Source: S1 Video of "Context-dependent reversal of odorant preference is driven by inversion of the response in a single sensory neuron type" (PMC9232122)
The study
The authors examine how Caenorhabditis elegans responds to an alcohol odorant, hexanol, alone or against a uniform background of a second odorant, isoamyl alcohol (IAA), using behavioural assays, calcium imaging and mutants.

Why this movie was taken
It shows the microfluidic behaviour assay on wild-type worms. About 20-30 young adults are loaded into a buffer-filled arena, allowed to disperse for about 5 min, then exposed to three parallel flowing stripes: odorant in the centre, buffer on both sides. Two arenas are shown side by side. Left: control, central stripe of 10⁻⁴ hexanol. Right: the same hexanol stripe, with 10⁻⁴ IAA in all buffer and stimulus streams. The darker horizontal band is the odour stripe, made visible by xylene cyanol dye; there is no fluorescent marker. Assays were recorded at 2 Hz during 20 min of constant odour; the movie is accelerated 40×. No clock or scale bar is visible in the frames supplied.

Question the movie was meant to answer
How do the worms move and distribute relative to the odour stripe over time in each arena, and do the two arenas differ?

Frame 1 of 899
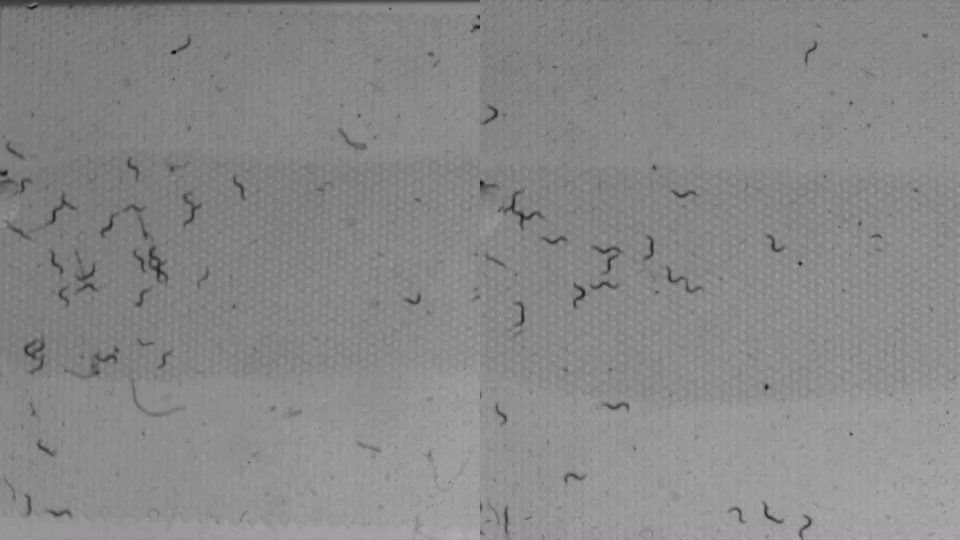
Each arena holds young adult *C. elegans* that crawl through buffer by passing dorsoventral bends along the body, pushing against the arena's microposts. From other work, paired head sensory neurons detect volatile alcohols through G protein-coupled receptors and cGMP signalling. AWC is the main sensor of IAA, and it is inhibited by attractive odour and activated on its removal. Downstream interneurons convert these changes into reversals, sharp turns and gradual steering, so a worm crossing an odour border compares concentrations over time and either continues or turns back. The experiment asks whether hexanol still guides these choices, and in which direction, when uniform IAA keeps the IAA-sensing pathway constantly stimulated, perhaps leaving other neurons or pathways to report hexanol.

Both populations still carry the imprint of loading. Many worms lie within the hexanol stripe, but they are crowded toward one end, near the apparent entry port, with few farther along it, while others are scattered in the flanking buffer. This clustering probably reflects incomplete dispersal, so it cannot yet be read as attraction. S-shaped bodies are consistent with active crawling, and a few tightly curved or overlapping worms may be turning or colliding. No difference in preference between the arenas can be inferred yet.

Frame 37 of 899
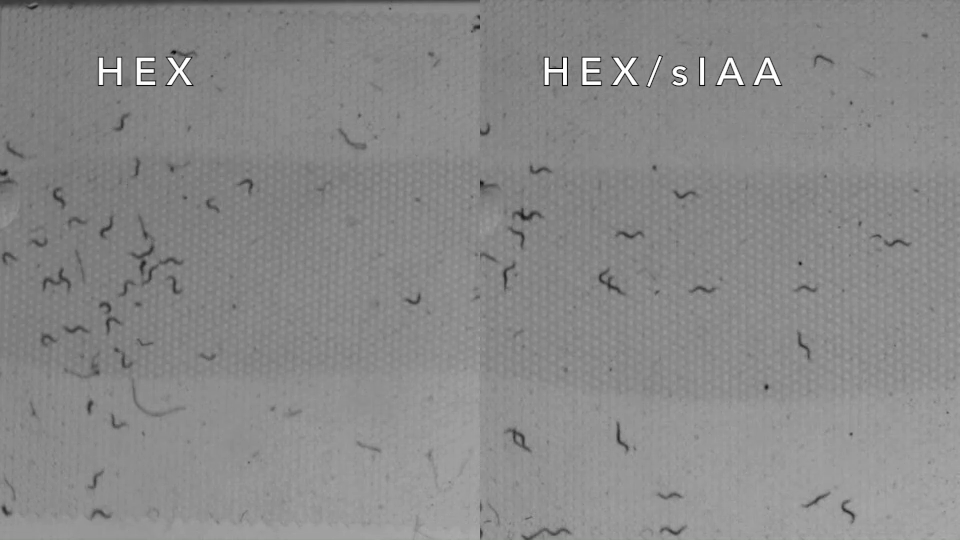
The two populations begin to diverge in how far they explore. Over about 48 s of assay time, most hexanol-only worms keep crawling and bending locally within the stripe near the loading end, with a few in buffer just outside each border. The worms in uniform IAA are more spread along their stripe. One travels from inside it across the border and keeps going into buffer, showing that leaving the odour does not always trigger an immediate return. Another curls tightly near the opposite border, then resumes shallow undulation close to the same spot, consistent with local reorientation.

Probably the head sensory neurons are biasing turns at hexanol borders differently under IAA. Yet IAA-exposed worms remain numerous in their stripe, and the populations started out spread differently, so this is weak evidence for altered preference.

A correction: several worm-like shapes in the hexanol-only arena have not moved, so they are probably immobile worms or debris and do not report odour choice.

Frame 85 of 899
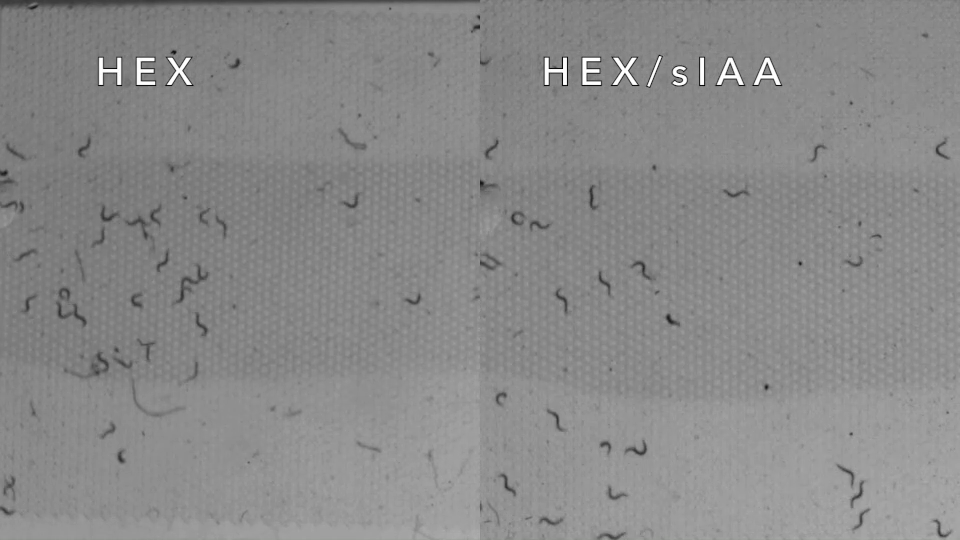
Hexanol is now acting as a boundary that holds worms in when it is the only odour, whereas worms in uniform IAA are draining from the stripe. Over about 64 s, one hexanol-only worm crawls out across the border, curls tightly in buffer, then comes back to the edge; its neighbours keep moving but stay mostly within the stripe. This fits turning evoked by odour loss, probably via AWC-type neurons activated when an attractive odour falls, driving reversals and turns through AIB and weakening AIY's support of forward runs.

In IAA, two worms leave the stripe one after the other and continue into buffer without turning back, while another approaches from the opposite side and lingers just outside. Worms in buffer now outnumber those inside, about sixteen to ten, where fifteen of about twenty-four began inside. From other work, uniform IAA makes hexanol activate AWC instead of inhibiting it (PMC12324235), which would turn attraction into repulsion, though simple loss of attraction plus random dispersal could still explain this much.

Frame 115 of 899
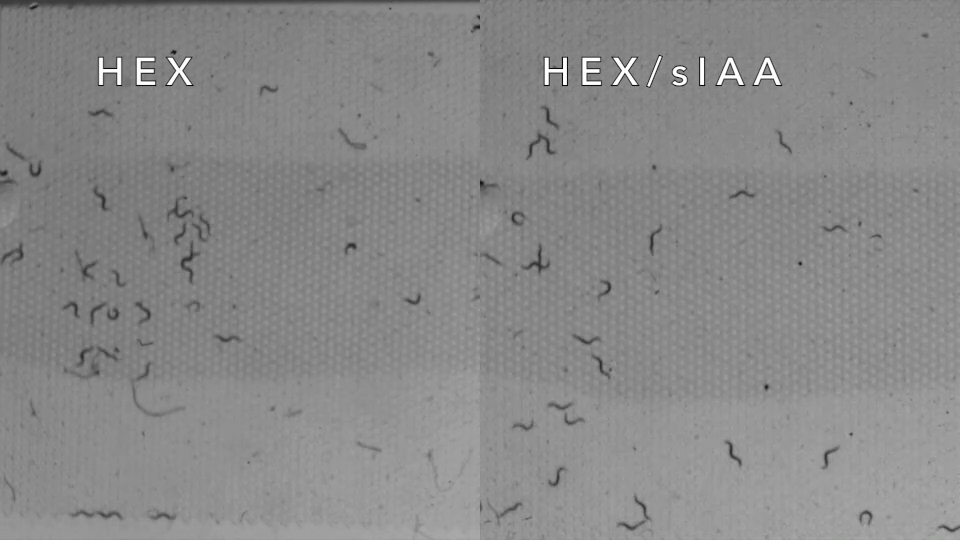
Hexanol alone now recaptures a worm from buffer, while under uniform IAA the worms outside still outnumber those in the stripe. Over about 40 s, one hexanol-only worm in buffer turns toward the border, closes into a ring about a body length outside it, then straightens and is back in the odour about 8 s later. That sequence resembles an omega turn and fits a sensory rise on losing odour, probably in AWC-type neurons. Other worms keep bending and regrouping, with one tight knot forming well inside the stripe, where body contact may slow them further. Retention is incomplete: another worm crawls deeper into buffer, and several follow the far wall nose to tail, probably steered by the barrier rather than by hexanol.

With IAA, one worm crosses out of the stripe and stays in buffer beside the border. Another appears to reach the opposite half of that border from the buffer, then withdraws. That retreat favours repulsion over mere loss of attraction, probably through hexanol-evoked turns, but it is a single encounter, and several worms still crawl inside the stripe. The coiled worm near the loading end has not moved, so it says little about choice.

My earlier "boundary" wording was too strong: much of the hexanol-only crowding lies away from the borders and partly reflects loading.

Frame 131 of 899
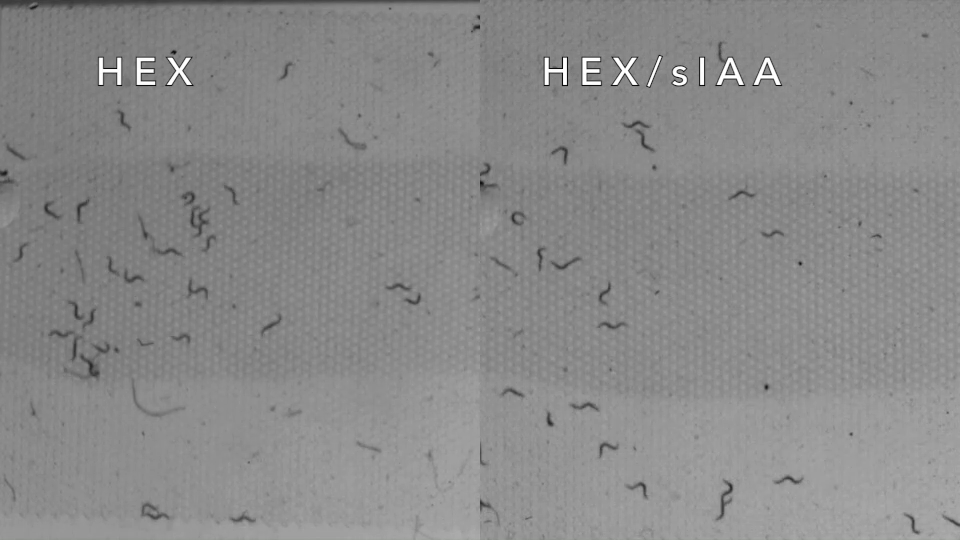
Worms in uniform IAA now leave hexanol through both borders. Over about 21 s, one worm crosses each edge and neither has re-entered. The first bends into a C as it meets the border, then lies in buffer alongside it; the second also bends sharply on its way to the opposite border, then joins another worm outside. So these worms still reorient, but falling hexanol does not send them back. Exits on both sides argue against sideways flow carrying them. From other work, AWC in uniform IAA is activated by hexanol rather than inhibited (PMC12324235), so its activity should fall, not surge, as a worm leaves, and forward crawling would continue. Active repulsion at entry remains less certain here, because I see no clear inward crossing that is aborted, and several worms still bend or turn within the stripe.

With hexanol alone, I see no clear exit. One worm curled at the edge moves inward, and the knot of worms loosens as members crawl apart inside the odour, so entanglement alone does not hold them there. The wall-followers still circulate far from the stripe.

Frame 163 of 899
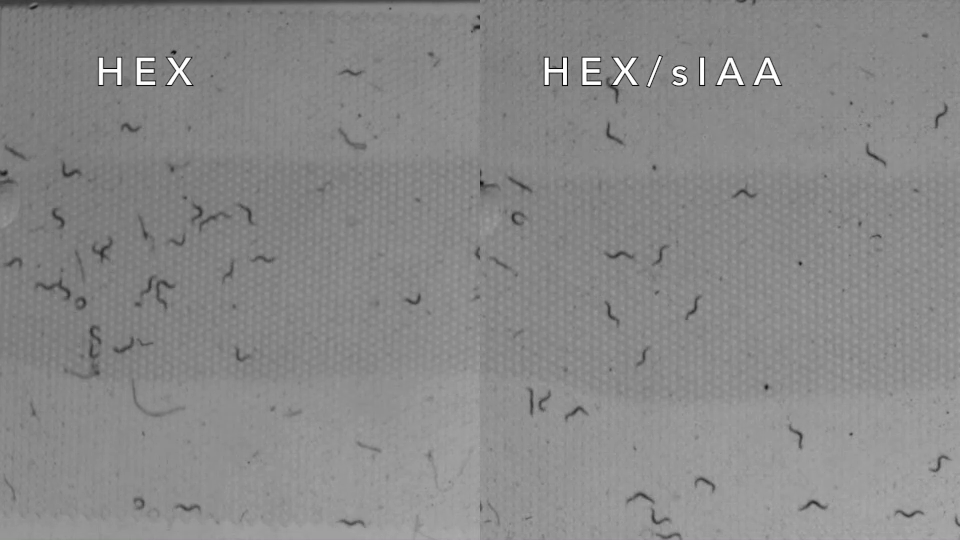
Uniform IAA leaves most worms outside hexanol, but the stripe has stopped emptying. Over about 43 s, roughly six or seven worms remain inside it. One appears to re-enter from beside a border and joins them, and another crawls deeper into the odour rather than leaving. In the buffer, one worm makes a long run parallel to the opposite border, just outside it, while others spread out or reach the far wall. Hexanol therefore seems at most a weak deterrent here, and my earlier "draining" was too one-way.

Hexanol alone still holds its worms by continual reorientation. One crawls to a border, bends, and lingers just inside without crossing; another turns back from farther along the stripe toward the crowd. The knot I described as loosening tightens again, then opens, so contact is repeated and transient. These turns fit an intact odour-loss signal, probably from AWC-type neurons, though crowding also promotes bends.

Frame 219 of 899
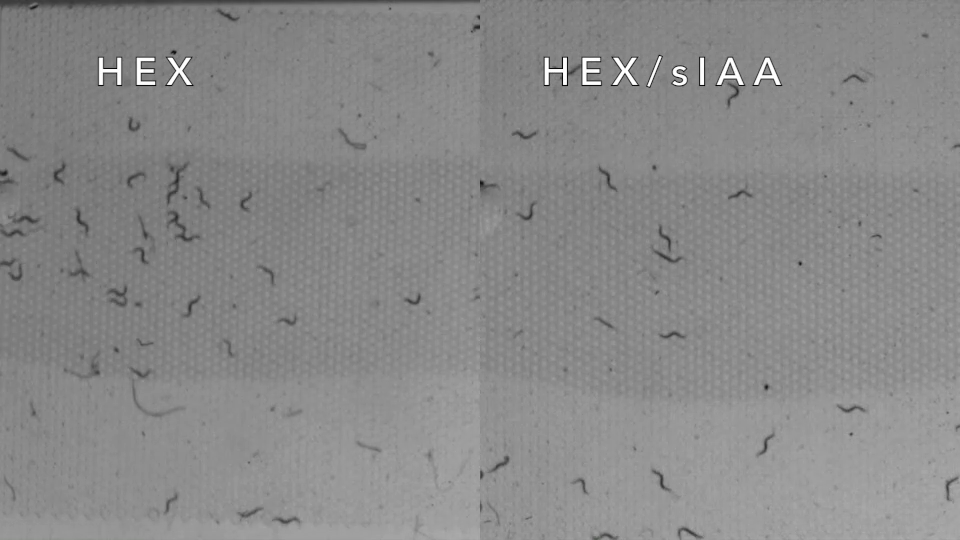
Hexanol alone still traps worms through turns at its edges. Over about 75 s, one worm reaching a border folds into a hairpin and returns inward. Another curls tightly just inside the opposite border, then crawls deeper into the odour, while a third keeps bending along that edge without leaving. These turns fit an intact odour-loss signal, probably from AWC-type neurons. The far end of the stripe remains nearly empty, so attraction alone cannot explain the crowding. Persistent turning, the loading position and repeated body contact, seen as chains of worms that form and break up, probably contribute.

Uniform IAA lets the stripe empty again: about nine worms inside fall to about six as three leave within the first 20 s or so, one through the border opposite the lettering and two through the nearer one. A group already outside disperses farther away. Two worms inside meet and stay together, and one that hovered outside the nearer border is now crossing back in, so hexanol is not a complete barrier. The long-coiled worm near the loading end opens into a hook but stays put. A straight worm slides about three to four body lengths along the stripe without bending, so it is probably being carried passively and does not report choice. Continued net loss fits a leaving worm receiving no signal to turn back, with weak aversion plausible.

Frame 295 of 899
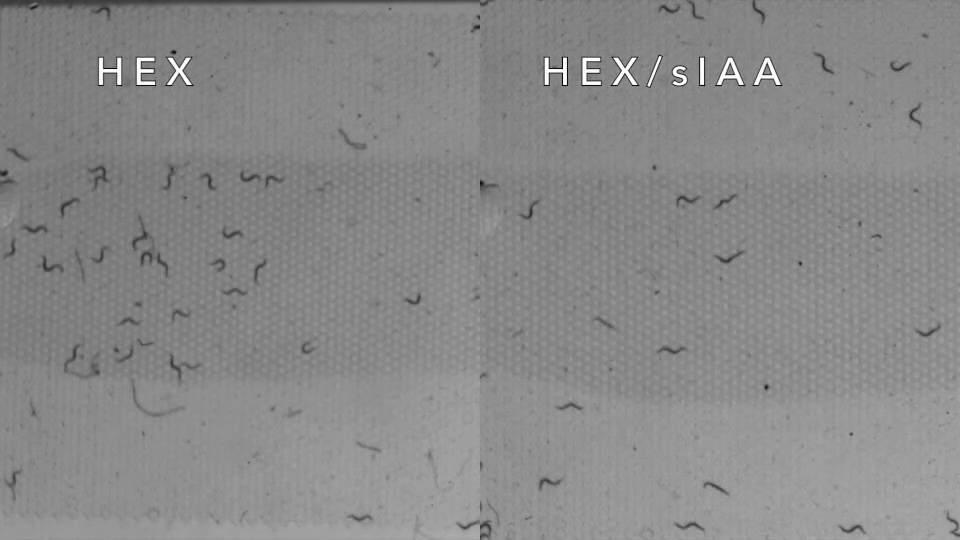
Hexanol alone keeps recapturing worms by turning them at both borders. Over about 100 s, a worm curled in the buffer straightens, then appears to re-enter the odour. Another closes into a ring at the opposite border and ends up back inside, resembling an omega turn, in which head and neck motor neurons bend the body back on itself. The crowd also spreads away from the loading end without spilling into buffer. This strengthens odour-loss turning over loading or entanglement as the explanation, although the far end stays sparse.

Uniform IAA leaves worms crossing both ways. One crawls out of hexanol and continues into buffer, while another enters through the opposite border and the worm that was straddling the nearer one moves in. A further worm makes a long run along the stripe interior, so hexanol neither elicits constant turning nor drives every worm out. About fifteen worms now lie in buffer against about five mobile ones inside, so the balance has held rather than worsened. The bias fits lost odour retention, with aversion still unproven.

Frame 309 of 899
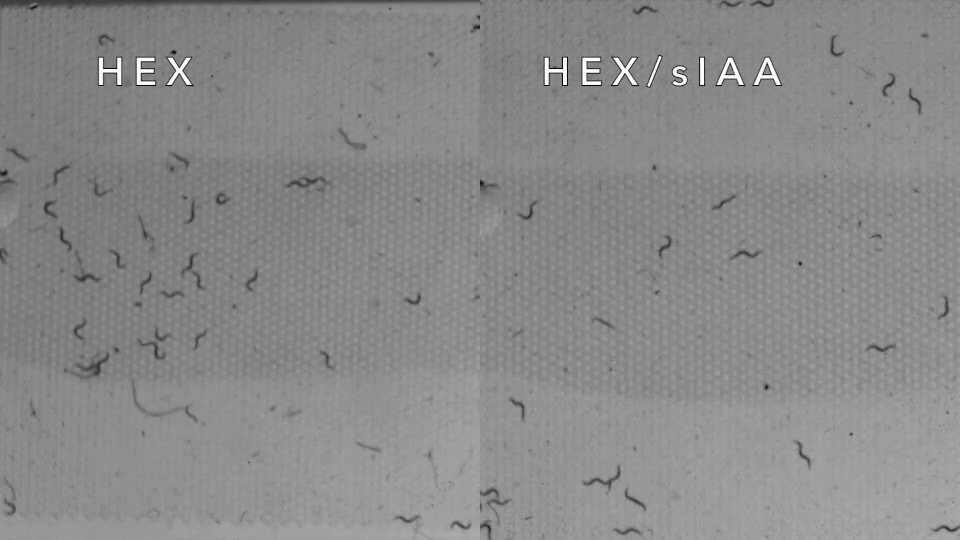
Hexanol alone still turns worms at its edges, but the turns bias rather than guarantee retention. Over about 19 s, one worm repeatedly curls at a border and stays just inside, while another moves in from the opposite edge and closes into a ring. A third curls right on the border, yet emerges into buffer, so a sharp turn does not always restore the heading. Two worms crawl along the inside of an edge toward the sparse end and overlap, extending the crowd without leaving, so the loading position matters less than I thought.

Under uniform IAA, I see no clear border crossing. One worm makes a long run through hexanol; another bends into a C deep inside and resumes crawling, and worms in distant buffer also curl. The turning motor circuit therefore still works; IAA has probably weakened its coupling to hexanol change. A worm just outside one border heads away, but it came from the edge of view, so it only hints at aversion.

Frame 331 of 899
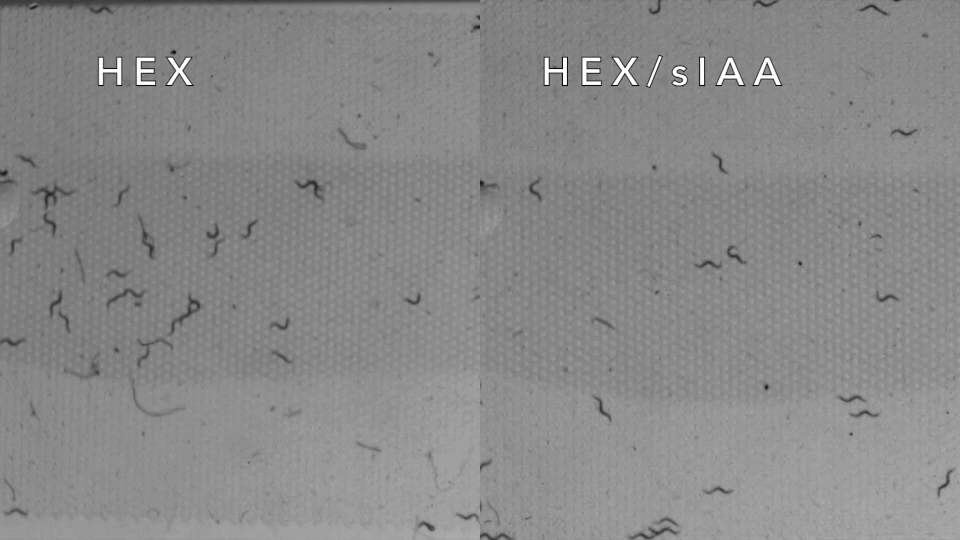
Hexanol alone recaptures a worm that had escaped, so odour-loss turning can act after the exit as well as at the edge. Over about 29 s, the worm that had emerged into buffer folds into a hook, curls into a C near the border and appears to crawl back in. That delay fits a sensory rise on leaving odour, probably in AWC-type neurons, being converted into a turn some body lengths later. My last note treated this turn as failed too early. Worms clustered at the same border also disperse inward, and one closes into a ring well inside, so turning is not confined to edges.

Under uniform IAA, one worm slowly crosses out and stays just outside, leaving about four mobile worms in hexanol. Another approaches from buffer, reaches the border, backs off slightly and turns parallel to it. This is the clearest aborted entry so far and supports weak aversion, though a neighbour crawling along that edge might have influenced it.

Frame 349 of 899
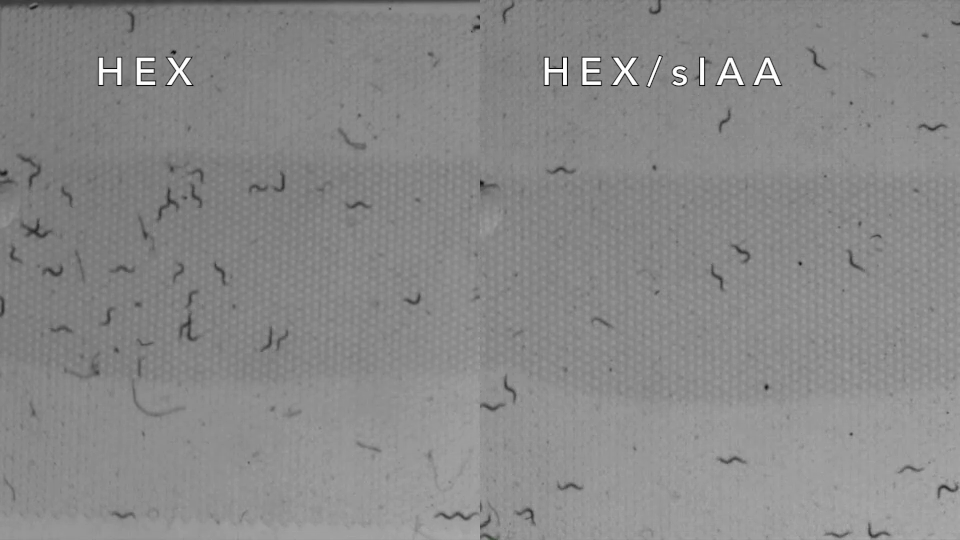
Uniform IAA lets hexanol's borders be followed or left, but rarely entered. Over about 24 s, one worm crawls from inside the stripe to a border and lies along its edge. It is the worm that lay coiled, then hooked, near the loading end, so it was alive and now leaves once it begins to crawl. The recent escapee from that border continues into buffer. At the opposite side, a worm tracks just outside the edge toward the loading end. One of the pair there also follows the edge, then veers away without entering. Only about three clearly mobile worms remain well inside, and one of these moves inward, so hexanol is not driving every worm out. Repeated edge contact without entry modestly favours weak aversion, probably from hexanol-evoked steering rather than obligatory reversals.

Hexanol alone shows no clear exit. One worm reaches the border, lies along it, then curves inward; two others near the opposite border stay side by side inside. The looped knot opens and worms regroup near an edge, still in odour, consistent with odour-loss turning, probably via AWC-type neurons, plus contact.

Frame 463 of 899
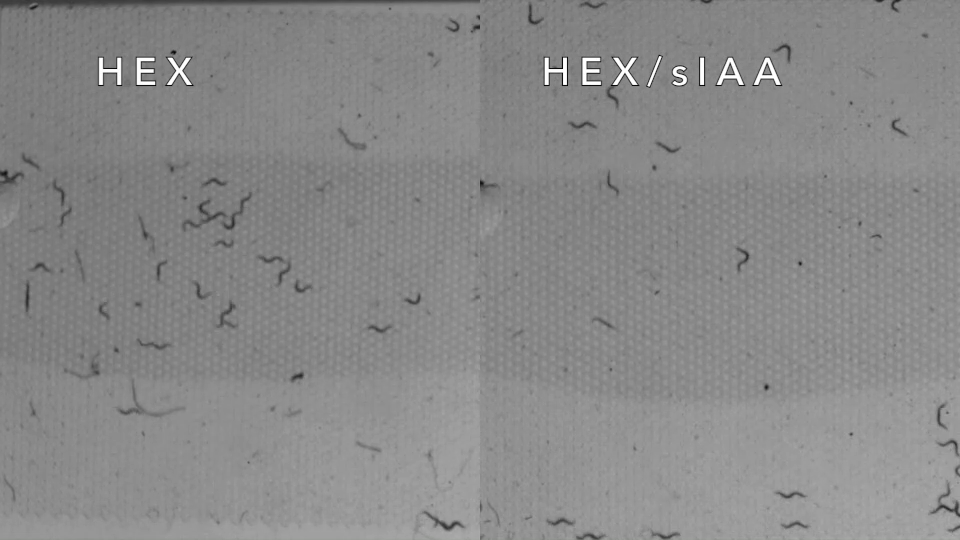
Uniform IAA has now turned the hexanol stripe into a zone the worms largely avoid. Over about 152 s its last crawlers leave, two across the border opposite the lettering and one across the nearer border. That last one first turns back inside at the edge, then leaves about 30 s later, so border turns still occur but do not hold it. Only one mobile worm remains well inside; it curls and re-bends nearly in place, while another now straddles the border nearest the lettering. The stripe covers roughly two-fifths of the arena yet holds one or two of about twenty worms, fewer than lost attraction plus random dispersal predicts. My frame 163 view that emptying had stopped was premature. Aversion is now the better reading, although worms collecting along walls and in a corner exaggerate it. In other work AWC responds to hexanol with the opposite sign in uniform IAA and drives avoidance (PMC12324235); this behaviour fits that, but cannot itself identify the neuron.

Hexanol alone still attracts: one worm hooks just outside a border and appears to re-enter, another touches the opposite edge and turns back, and a knot forms and loosens deep inside. One worm near the loading end stops crawling about midway and no longer reports choice.

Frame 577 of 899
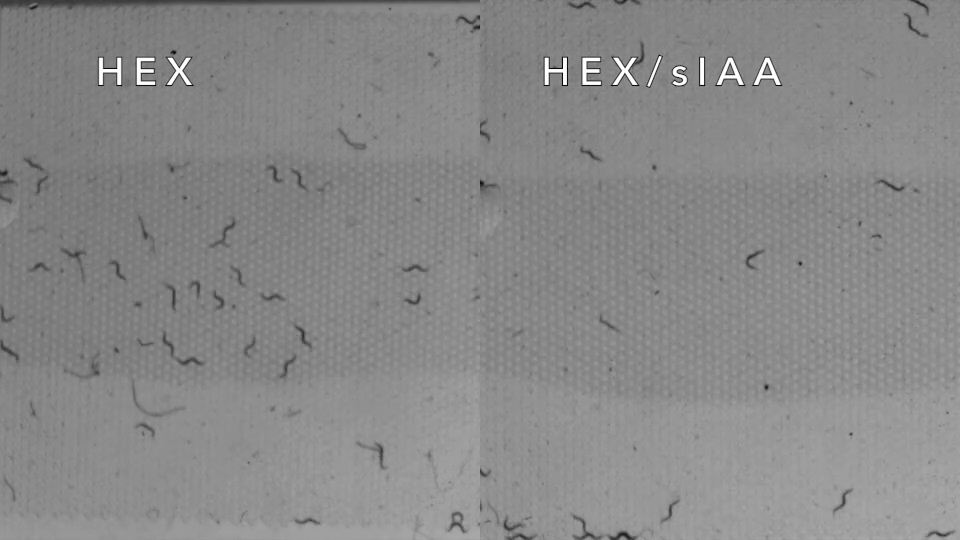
Worms in uniform IAA now avoid hexanol by cutting entries short. Over about 152 s, one worm crosses just inside the border nearest the lettering and is gone from the stripe about 30 s later; another straddles that border and also does not stay, and a third now lies just inside it. On the opposite side one worm dips in and is back in buffer within about 15 s, and another slips in but soon passes out of view. Meanwhile, the corner crowd breaks up and worms reach the opposite end of the wall, yet the stripe does not refill. This weakens wall-trapping as an explanation and supports active aversion: rising hexanol probably drives turns, as expected if it now activates AWC (PMC12324235). The lone bending worm inside has barely moved, so it is probably caught or impaired and should not count as choosing hexanol.

Hexanol alone still retains roughly twenty worms. Their knot scatters across the stripe, not into buffer. One worm emerges at a border, hooks there and appears to re-enter, consistent with odour-loss turning. Another keeps bending just outside without returning, and late on one crosses the same border and keeps going toward the far wall, so recapture remains probabilistic.

